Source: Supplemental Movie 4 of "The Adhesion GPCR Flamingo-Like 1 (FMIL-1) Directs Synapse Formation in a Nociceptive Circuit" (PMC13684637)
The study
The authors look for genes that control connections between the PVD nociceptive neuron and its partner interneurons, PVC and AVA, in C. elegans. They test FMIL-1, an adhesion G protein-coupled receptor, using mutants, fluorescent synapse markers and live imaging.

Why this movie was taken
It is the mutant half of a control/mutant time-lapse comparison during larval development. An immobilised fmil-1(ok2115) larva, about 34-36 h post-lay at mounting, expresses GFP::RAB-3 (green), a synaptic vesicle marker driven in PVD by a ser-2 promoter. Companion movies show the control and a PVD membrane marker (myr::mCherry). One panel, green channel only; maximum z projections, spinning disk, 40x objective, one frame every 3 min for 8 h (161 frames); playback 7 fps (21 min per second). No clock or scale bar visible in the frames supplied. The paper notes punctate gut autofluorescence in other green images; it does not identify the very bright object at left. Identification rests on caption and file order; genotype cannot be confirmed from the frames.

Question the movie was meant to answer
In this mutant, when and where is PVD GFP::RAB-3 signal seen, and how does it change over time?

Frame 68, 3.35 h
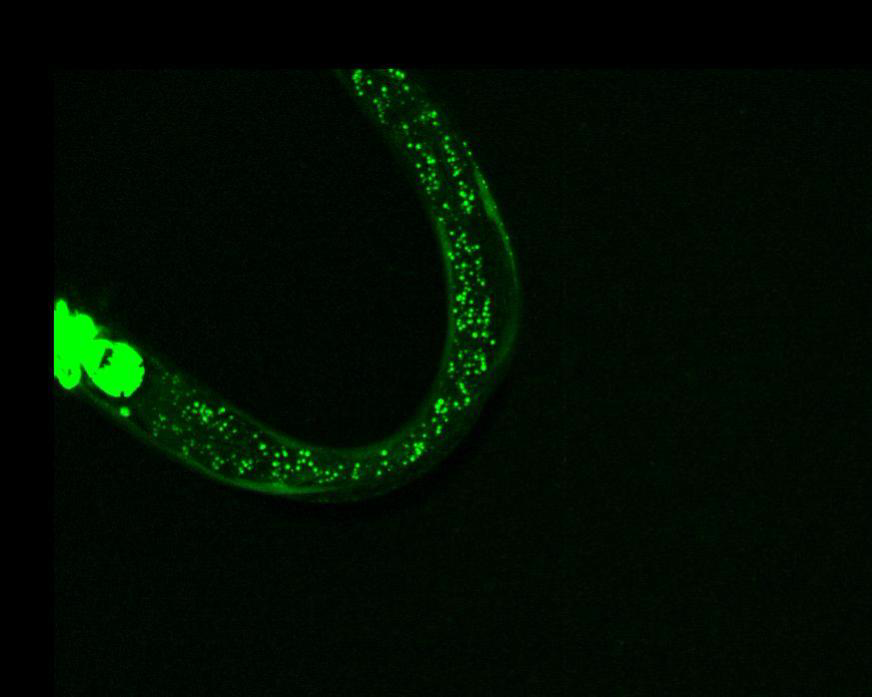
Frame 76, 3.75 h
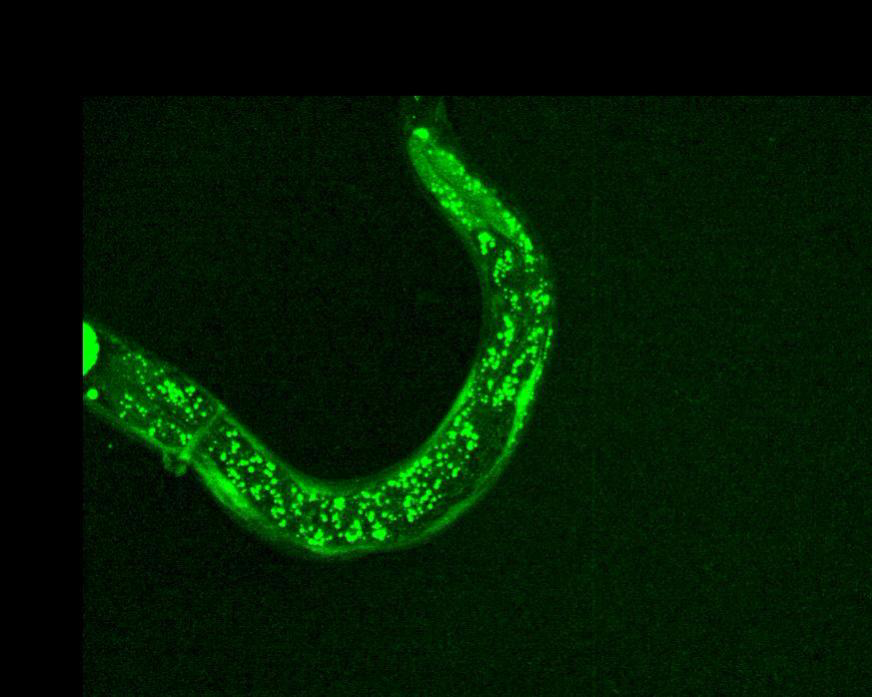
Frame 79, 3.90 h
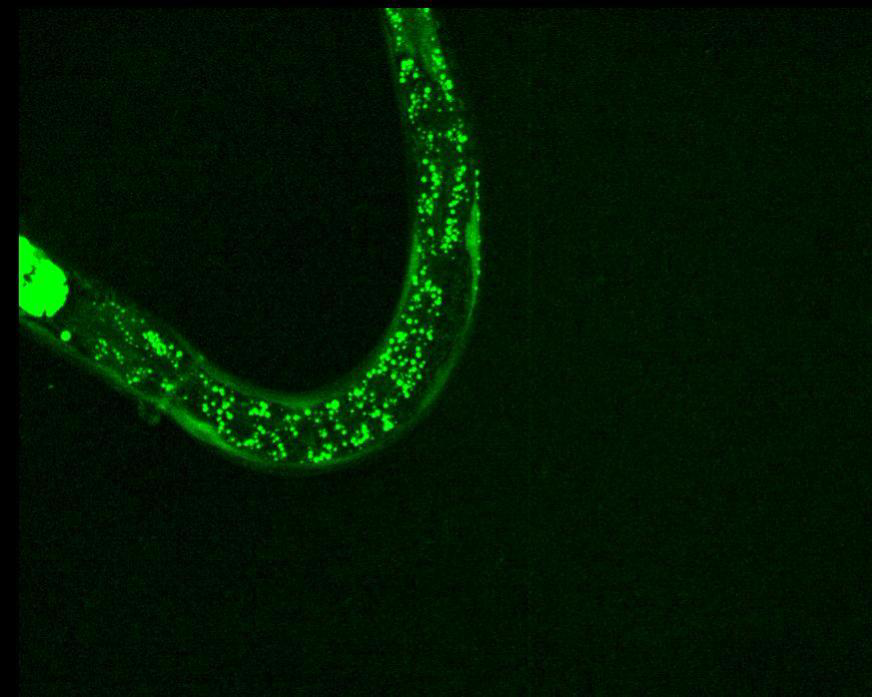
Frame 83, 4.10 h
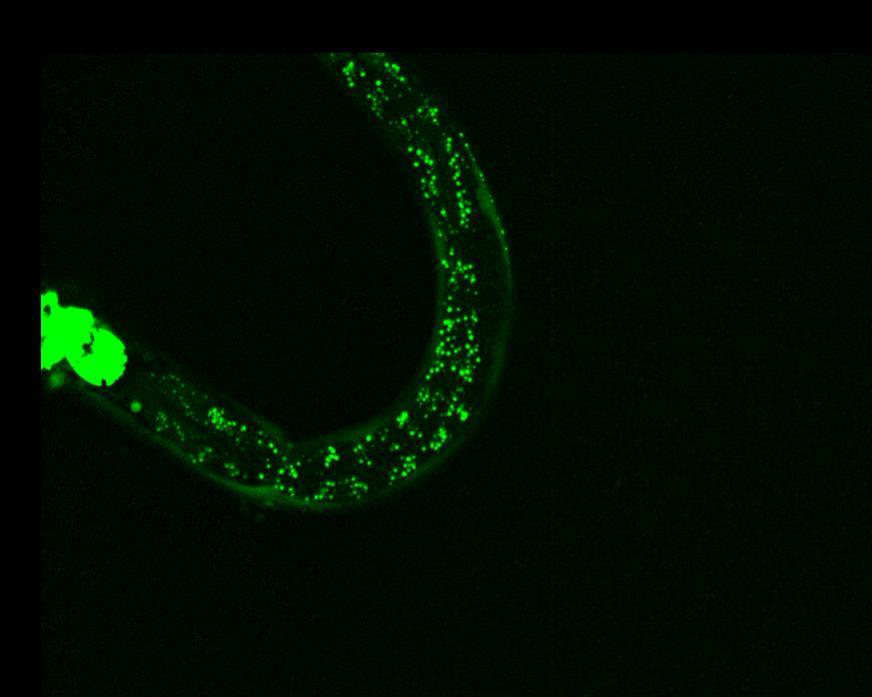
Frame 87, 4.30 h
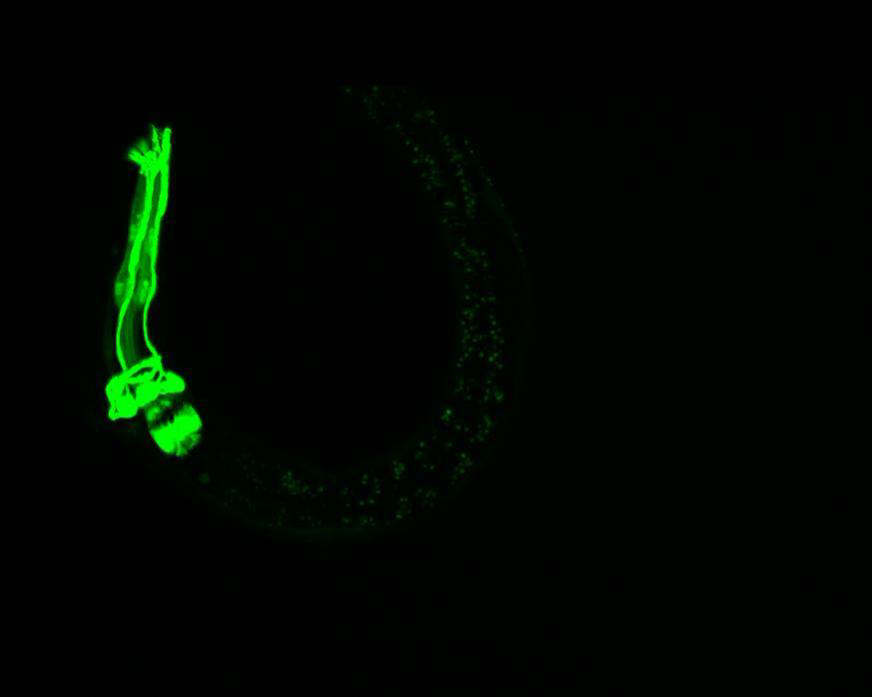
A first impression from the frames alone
Cluster addition almost stops after about 3.5 to 4 h and the row stays frozen in number and order. About seven dots at 3.7 h are still about seven at 8.00 h, in the same order. Earlier notes report that the control continues to about fifteen on an axon of similar recorded length. Inference: the mutant may show an early halt in adding sites as well as slower accumulation, so FMIL-1 could act on continued addition or retention. Mounting stress, age difference and n = 1 are strong alternatives.

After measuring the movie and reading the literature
Mutant synapse row still adds dots late
In the one fmil-1 mutant larva filmed, the early synaptic-vesicle dots keep their order for hours, but the row is not frozen in number: about three weak dots appear near the front end of the axon after about 5 h, as about two do in the one control larva, which has more dots throughout.

The claim was that the row of GFP::RAB-3 dots on the PVD axon of an fmil-1 larva stops gaining members at 3.5-4 h and stays frozen in number and order, unlike the control. What it most needs, more larvae, recovery and rescue, cannot be tested here: there is one mutant and one control. Fig 4, which plots the experiment, could not be opened.

I traced the axon in each animal's membrane movie and straightened the green signal along it. In 1 of 1 mutant, about eight early dots keep their order from frame ~50 to 161. The number is not frozen. Ahead of the last strong early dot, the mean count goes from 0.2 (frames 67-75) to 2.8 (frames 152-161); in the control it goes from 0.0 to 2.0. The first reader probably missed these weak dots.

Were they merely hidden earlier? Artificial spots at 20% of the bright dots' height, placed in the same stretch of the early hazy frames, were recovered in 96-100% of trials, so dots of the late brightness would have been seen. Spots half as high were recovered only 63-71% of the time, and two sites show faint signal by frames 79-98. Faint precursors are therefore possible for two dots; the third appears only at about 6 h.

Some results go the other way. Away from the tip the mutant gains nothing (8.9 to 8.0) while the control gains about 1.4 (12.3 to 13.7). Whole-row gain is equal in proportion, +29%, at a 20% cut-off only; at 10% it is +1.5 versus +3.2, and at 5% the mutant count falls. A reduced filling between existing dots in the mutant is thus not excluded, though the control's proximal row is crowded and close dots may just resolve better. A complete halt is excluded for this larva.

Seen: stable order, late distal dots in both animals, fewer dots in the mutant throughout. Untested: genotype as cause, mechanism, synaptic identity, and whether drug mounting slows both, although dendrites keep branching. The onset offset is at most ~0.5 h.

The source paper, the nearest known work, states that formation is faster and plateaus higher in controls (n>=10 per time point) and that counts are stable from mid-L3 to late L4 in both genotypes. Supplemental Figs 2, 3 and 6 hold no time-lapse. PMC6355192 makes a similar analysis in another neuron. The observation is half right, its mutant-specific reading is not supported, and the lower plateau is already in the paper.

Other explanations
1. Mutant-specific early halt. Against: distal peaks rise from 0.2 to 2.8 in the mutant. For: away from the tip the mutant gains none (8.9 to 8.0 at 10%; 7.7 to 7.1 at 20%) while the control gains about 1.4 (12.3 to 13.7; 10.7 to 12.1); whole-row gain is also smaller in the mutant at 10% (+1.5 v +3.2) and negative at 5%. A narrower version, no late filling between existing dots, is thus not excluded. The control's extra proximal peaks lie in a crowded, bright region where close dots may simply resolve better. ~15% for the narrow version; under 5% for a complete halt.

2. Both larvae slowed by drug mounting. For: tricaine, levamisole and muscimol are used. Against: dendrites keep branching and dots are added. May contribute in both; not testable here.

3. Distal dots revealed, not added. Against: 96-100% recovery of injected 20% spots in the early hazy frames; the third dot appears long after haze clears. For: 10% spots are often missed and faint signal is present at two sites by f79-98. ~5% for all three dots; growth of faint precursors is possible for two.

4. Age offset. PVD soma is clear by about frame 18 (control) and 28 (mutant, with 24-27 defocused): at most ~0.5 h, too little to make a halt.

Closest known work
PMC13684637 (opened) is nearest: the same experiment, reporting slower rise and lower plateau in fmil-1, n>=10 per time point. Left as new: only a single-pair description that dots keep their order and late ones are distal, which is minor.

PMC6355192 (opened by passage): time course of RAB-3 at PLM presynapses; rpm-1 mutants are delayed, reach normal level, then lose sites. Same formation-versus-maintenance logic; different neuron and gene, and later loss.

PMC5500376 and PMC10695385: seen in search listing only, not opened; leads.

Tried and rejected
Fixed-intensity counting (display scale changes). The 5% cut-off for early mutant frames (untracked scatter), though its falling count is reported. Template alignment before frame ~47 in the mutant (correlation <0.6). The scale change at frame 98/99 is an alignment effect, checked on unaligned strips. Absolute axon growth is not claimed, as bending alters projected length. My earlier 'equal proportional gain' was narrowed: it holds at one cut-off only. Searches gave no other PVD time-lapse.

